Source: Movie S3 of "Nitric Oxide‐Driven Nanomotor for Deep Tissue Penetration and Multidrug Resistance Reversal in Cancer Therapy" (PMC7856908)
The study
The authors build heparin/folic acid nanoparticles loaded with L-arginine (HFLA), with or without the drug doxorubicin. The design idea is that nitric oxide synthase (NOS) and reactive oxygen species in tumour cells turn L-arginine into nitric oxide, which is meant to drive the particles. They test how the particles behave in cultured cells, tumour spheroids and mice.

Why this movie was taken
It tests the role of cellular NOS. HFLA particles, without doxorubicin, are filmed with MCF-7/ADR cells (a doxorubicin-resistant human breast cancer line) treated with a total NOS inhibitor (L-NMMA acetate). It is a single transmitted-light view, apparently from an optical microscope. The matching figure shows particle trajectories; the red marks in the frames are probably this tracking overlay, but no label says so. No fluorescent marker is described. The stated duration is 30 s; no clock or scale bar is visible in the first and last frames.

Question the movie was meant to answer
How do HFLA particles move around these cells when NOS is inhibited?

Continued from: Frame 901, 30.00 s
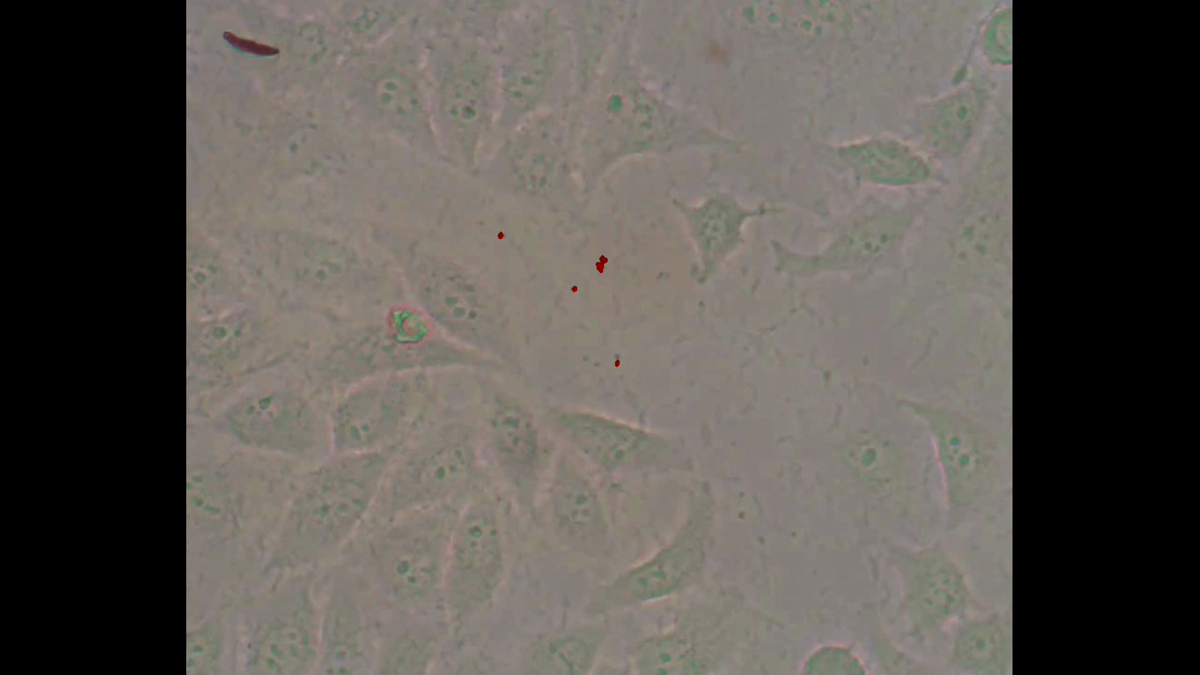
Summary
NOS can oxidise L-arginine to nitric oxide, the intended propellant for HFLA; L-NMMA competes for its active site. Attached MCF-7/ADR cells surround a cell-free space holding four tracked particles or aggregates. Within 3 s most tracks fill into compact blobs; further growth near 5.5 s matches a small stage shift, and at 9.73 s none has travelled away. Three stay confined to 30 s. The one nearest the star-shaped cell grows slightly around 15 s, makes a short excursion of probably 1-2 µm at about 21.5-23.6 s, and wanders locally afterwards. Such small motion suggests large aggregates, dish contact or both, since a free nanoparticle should diffuse farther.

Meanwhile, out-of-focus bodies drift overhead from the start. One near the upper-left cells covers about two cell lengths, slowing as it sharpens into a curved, tapered rod; a broad blur crosses the cell-free space, over three cell lengths; a smudge above the star-shaped cell covers about one. All lurch sideways and return at 7.0-7.8 s. Sinking and weak flow, slower near the dish, probably explain the drift. The cells keep their shapes and contacts, with no visible acute injury, although NOS activity and NO remain unseen.

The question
With NOS inhibited, the tracked HFLA particles mostly stay put. Three show only confined jitter, and one spreads over a few micrometres, without a sustained directed run. Comparing 0, 9.73 and 30 s shows this best; 17.60 and 30 s bracket the one clear excursion.

The movie answers the descriptive question fairly clearly for these four objects, but only partly tests the role of NOS. It has no NO readout, scale bar or measured particle size, and no matched control. In the study's companion movies, single HFLA-DOX particles beside MCF-7/ADR cells, without a stated NOS inhibitor, trace long paths, about a third of a cell length or more. With uric acid, a floating body moves the same general way as the particle, so flow may contribute. HFLA-DOX with macrophages stays as confined as here, again without a stated NOS inhibitor. Stillness is therefore not specific to NOS loss. Binding, aggregation or poor access to intracellular NOS could produce it, and residual NO from ROS cannot be excluded. The movie is compatible with NOS-dependent motion but does not demonstrate it.

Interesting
1. One particle wanders while three stay confined in the same medium. It may be loosely tethered, perhaps through heparin-binding proteins on the dish. I am confident of the difference, but the tether is a guess from one particle. Track many particles on passivated and fibronectin-coated dishes without cells, adding soluble heparin as competitor and measuring aggregate size.

2. An upper spread cell contains a dense, round inclusion, larger than its nucleoli, that persists throughout. It could be a lysosome or vacuole, a lipid droplet, an engulfed fragment or an unusually large nucleolus. Its presence is fairly certain, its identity and any link to HFLA unknown. Use DNA, LysoTracker and lipid stains with labelled HFLA, including untreated cells.

3. Floating bodies drift the same general way at different speeds while the cells hold still, and the rod slows as it comes into focus, suggesting flow that weakens toward the dish. Confidence is fairly high for flow, lower for each body's height; the rod is probably debris, though a crystal or organism is possible. A particle tracked away from the dish would be carried by this flow, so propulsion needs a flow reference. Map flow with inert beads at several heights, and examine cell-free medium by polarised light and culture.

